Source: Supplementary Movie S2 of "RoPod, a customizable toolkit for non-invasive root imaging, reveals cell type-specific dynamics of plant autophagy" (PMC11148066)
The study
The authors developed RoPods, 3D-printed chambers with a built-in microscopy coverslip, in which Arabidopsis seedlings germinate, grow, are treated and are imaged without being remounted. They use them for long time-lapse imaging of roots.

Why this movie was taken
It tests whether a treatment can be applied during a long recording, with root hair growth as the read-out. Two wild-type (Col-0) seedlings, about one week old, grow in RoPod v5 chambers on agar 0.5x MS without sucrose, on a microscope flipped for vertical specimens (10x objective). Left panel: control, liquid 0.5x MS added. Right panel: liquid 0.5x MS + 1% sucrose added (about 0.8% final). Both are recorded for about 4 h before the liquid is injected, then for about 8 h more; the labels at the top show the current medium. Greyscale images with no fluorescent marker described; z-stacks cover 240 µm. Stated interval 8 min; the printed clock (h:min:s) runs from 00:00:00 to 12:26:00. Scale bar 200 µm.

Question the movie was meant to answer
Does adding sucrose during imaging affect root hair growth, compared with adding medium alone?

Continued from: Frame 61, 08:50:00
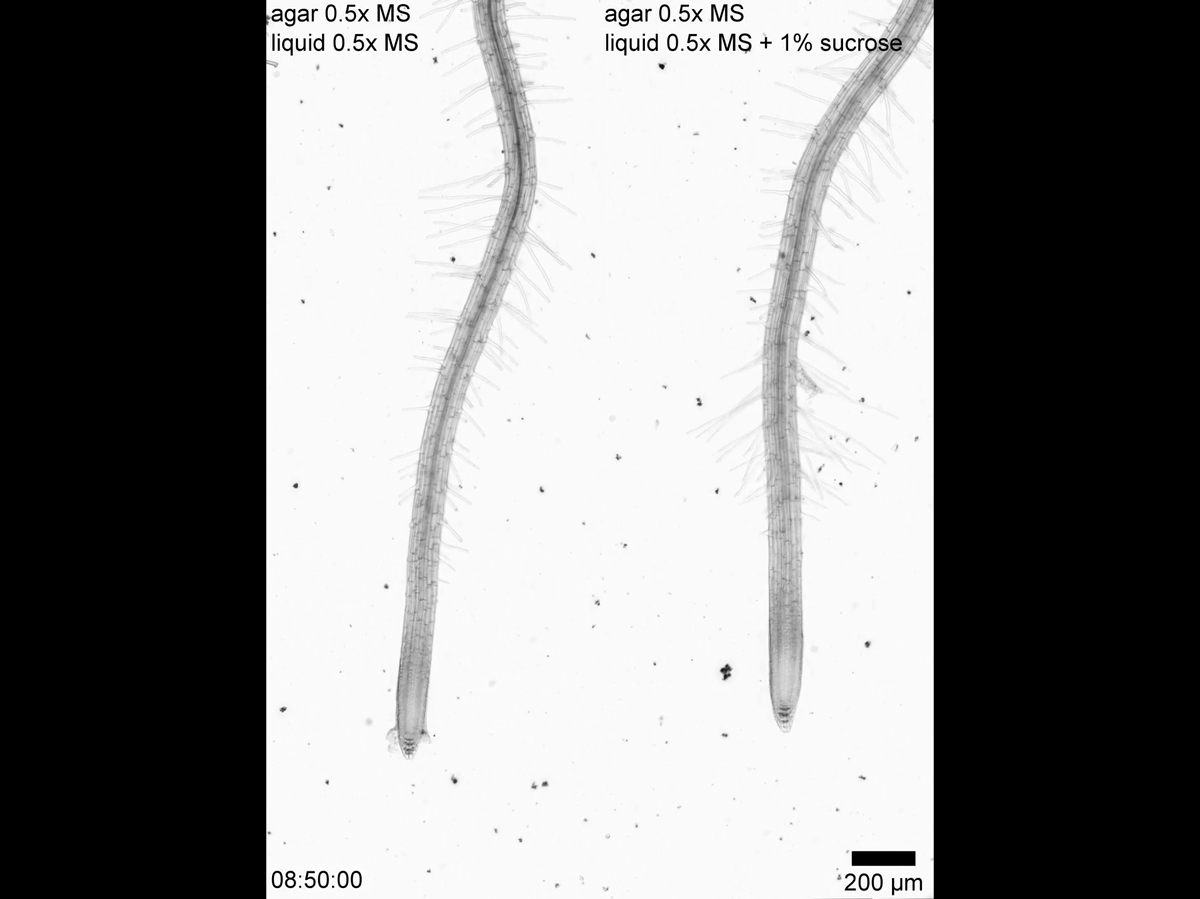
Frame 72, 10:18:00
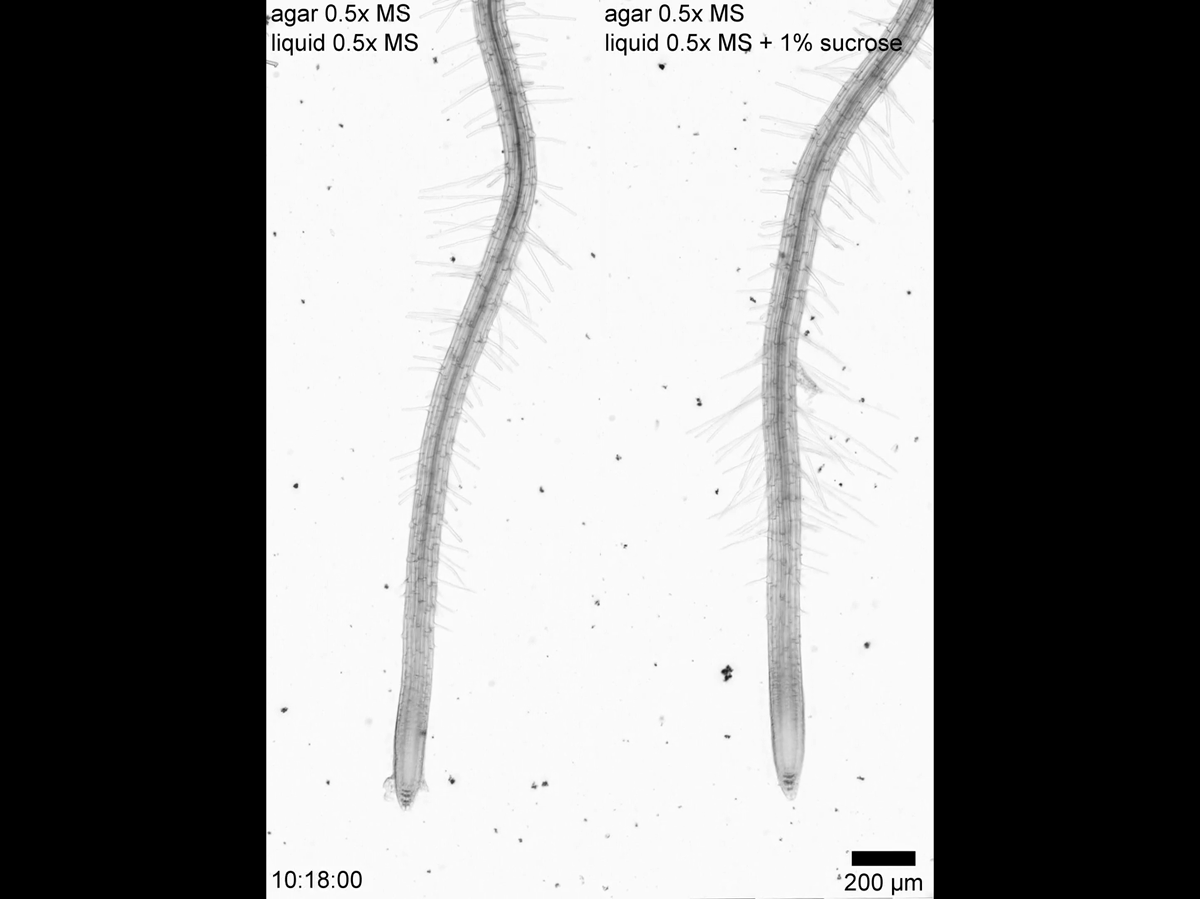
The control root is now speeding up too, so faster elongation cannot be credited to sucrose alone. Its tip advances about 165 µm in 88 minutes, near 110 µm/h and faster toward the end, exceeding even its pre-treatment rate. The sucrose-treated tip gains about 215 µm, near 147 µm/h. The gap therefore narrows to roughly 35 µm/h. Softer or wetter surroundings, or rising carbon supply from the shoot, could lift both roots; sugar may have made the treated root respond earlier and more strongly.

The hair contrast holds better. In the treated root, trichoblasts that were smooth or barely bulging now bear hairs up to about 150 µm, and a slightly older one passes 200 µm. Their tips advance about 1.7 µm/min, faster than the hairs growing soon after the medium change. The control also improves somewhat: one short hair extends to about 130 µm at 1 µm/min, and others begun in this interval reach about 80 µm, but they remain sparser, and its previously stopped hair does not resume. Sucrose therefore probably raises the speed of tip growth as well as prolonging it, rather than simply permitting it.

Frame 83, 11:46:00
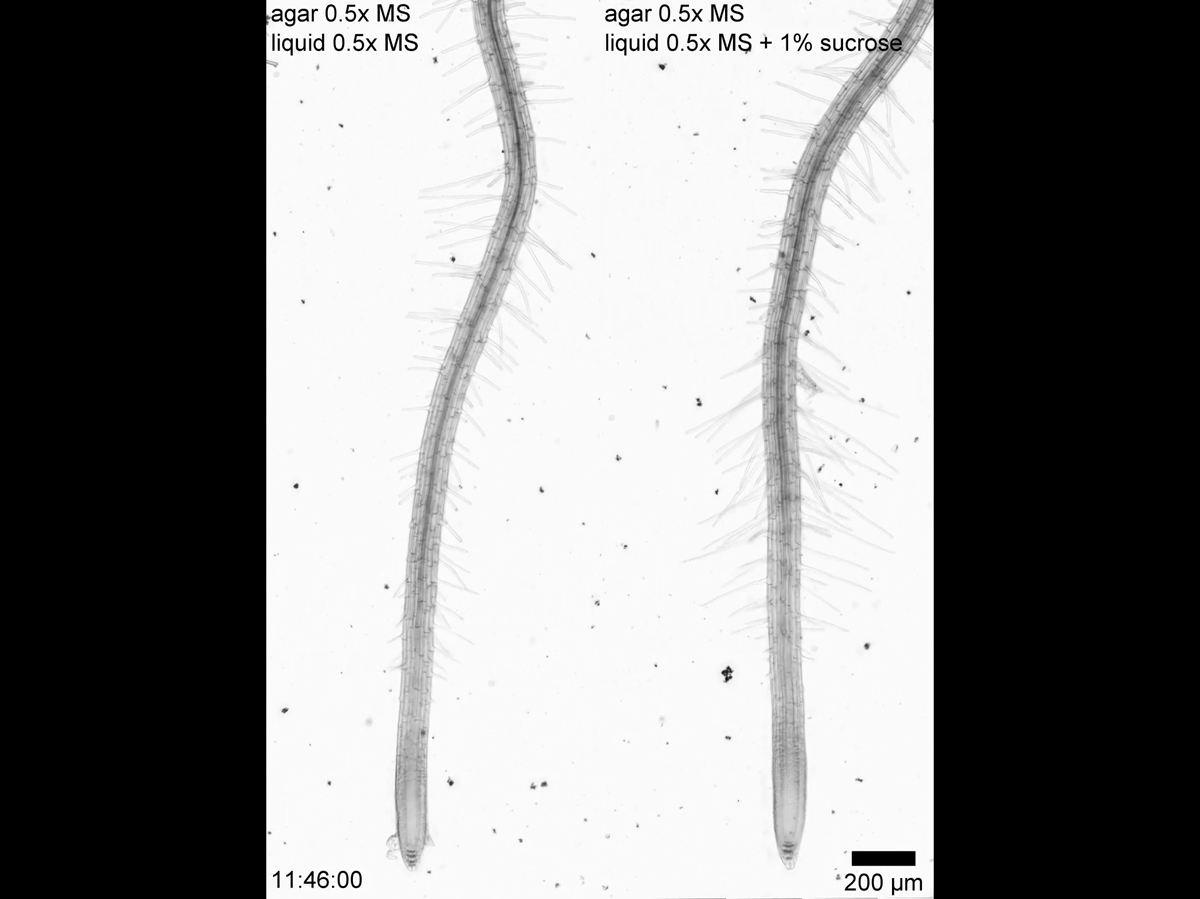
The control root has almost caught up in elongation, so sustained sucrose supply no longer separates the two roots clearly by extension rate. Its tip gains about 190 µm in 88 minutes, near 130 µm/h, against about 220 µm, or 150 µm/h, in the treated root, and the two advance almost alike toward the end. Sugar may have hastened acceleration, while the cause of the control's later rise remains unknown.

Hair growth still differs, even at similar root speeds. In the treated root, epidermis that bore only bulges at the start now carries hairs of roughly 160 µm, implying about 1.6-1.8 µm/min, and slightly older ones exceed 200 µm, one reaching about 330 µm. The control also initiates hairs on both flanks. Its best recent ones grow near 1 µm/min to about 110-155 µm, somewhat longer than those that stopped around the medium change, but most are still below 100 µm. The control's hairs thus share a little in its recovery without approaching the treated ones. Sucrose therefore probably supports apical extension through carbon or sugar signalling beyond its effect on root elongation, although one root per condition cannot exclude individual differences.

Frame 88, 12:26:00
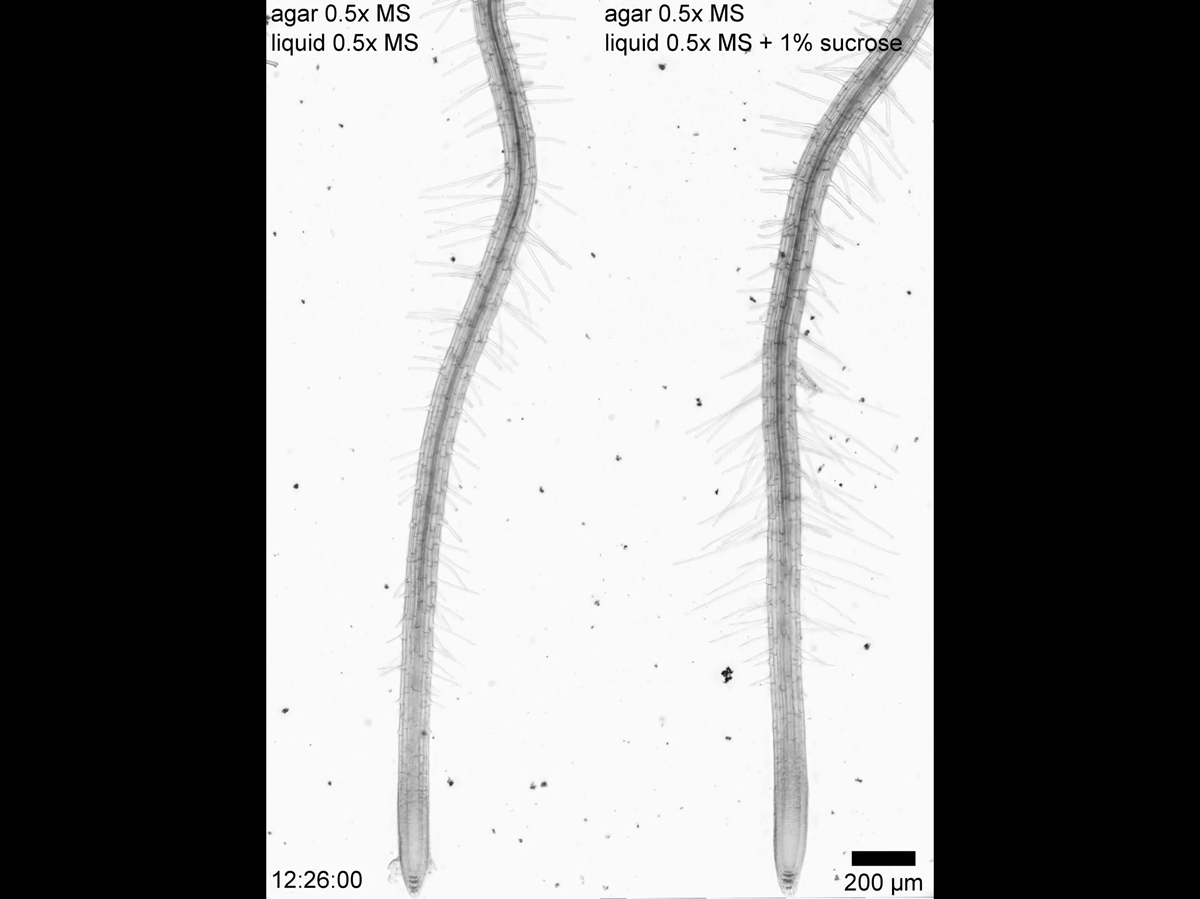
By the end, the two roots extend almost equally fast, so the lasting contrast lies in their hairs. Over 40 minutes both tips advance steadily by about 80-90 µm, near 120-135 µm/h. Cell expansion behind each meristem is therefore running at similar rates with or without added sugar. This supports the view that sucrose at most hastened the acceleration.

In the treated root, young hairs gain roughly 45-60 µm, about 1.1-1.5 µm/min, and short new hairs emerge tipward of them. Many hairs farther back remain at about 200-380 µm with little further gain. The control still initiates hairs tipward too, so trichoblast specification and bulging do not need external sucrose, but its finished recent hairs end at only about 65-155 µm.

Sucrose probably lets each apex secrete wall both faster and for longer, as fuel or signal. The duration of tip growth is a known lever on hair length: in other work, loss of the receptor kinase RHS10 lengthens hairs by prolonging growth rather than speeding it (PMC4783376). No osmotic control was included, and only one root per condition is shown, so neither mechanism nor generality is settled.

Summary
Each Arabidopsis root extends by adding meristem-derived cells and elongating them behind the tip. As elongation ends, trichoblasts form hairs by apical growth, so the hair zone follows the tip. Before liquid was added, both roots slowed to about 60 µm/h by 04:24 while still starting hairs. Neither visibly stalled after the medium change, which came by 04:40. The sucrose-treated root sped up within the first hour, reaching about 100 µm/h by 06:24, 135 µm/h by 07:22 and about 140-150 µm/h later. Its young hairs kept growing at about 1.1 µm/min through 06:24, when most control hairs had stopped at 70-105 µm. They built a dense brush, with many hairs about 200-380 µm long by 12:26. Hairs begun later in the treated root also grew faster, at 1.4-1.8 µm/min. The control ran near 55 µm/h at 06:24 and rose to about 130 µm/h by late in the recording; its finished recent hairs ended at only about 65-155 µm. Elongation therefore converged, whereas hair length did not. Sugar probably supports apical secretion as fuel or signal, but the molecules responsible are not visible.

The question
The movie answers partly: adding sucrose was followed by clearly longer root hairs than adding medium alone. Control hairs grew at up to about 1 µm/min for roughly one to two and a half hours; many treated hairs grew for three to five hours, and the later ones faster. The control still initiated hairs, so sucrose mainly enhanced their extension. Medium alone and, late on, root elongation rate do not explain the contrast. One caution comes from the baseline: by 04:24 the later-treated root already had a new hair of about 170 µm, against at most about 120 µm in the control, though the final gap is much larger. With one root per condition, individual variation remains possible. Without an osmotic control, sugar's nutritional or signalling role cannot be separated from osmolarity here; in other work mannitol at the same concentration did not reproduce sucrose's promotion of root elongation (PMC9623095).

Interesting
First, hairs may respond only while young. In the treated root, hairs still growing around the medium change became long, whereas older ones shootward, some finished near 100 µm, showed no regrowth in eight hours. Confidence is moderate. Sucrose could be added at different hair ages, tracking each hair and an apical ROP or calcium reporter.

Second, sucrose may act first on when a hair stops and only later on its speed. Treated hairs showed no obvious jump in rate at the medium change but outlasted control hairs; faster tips appeared after about 08:50. In other work hair length is set by how long the transcription factor RSL4 persists (PMC5111604), which sugar could prolong. Confidence is moderate, from about ten hairs per root. An RSL4 reporter with single-hair tracking would test this.

Third, control hairs formed during recording stayed shorter than the longest present at the start, some of them before liquid was added, and recovered only slightly as the root sped up. Declining carbon supply, imaging conditions, wetter surroundings or a daily rhythm could each contribute, so confidence is low. Replicates with varied shoot illumination and time of day, an uninjected control and unimaged siblings would distinguish these.

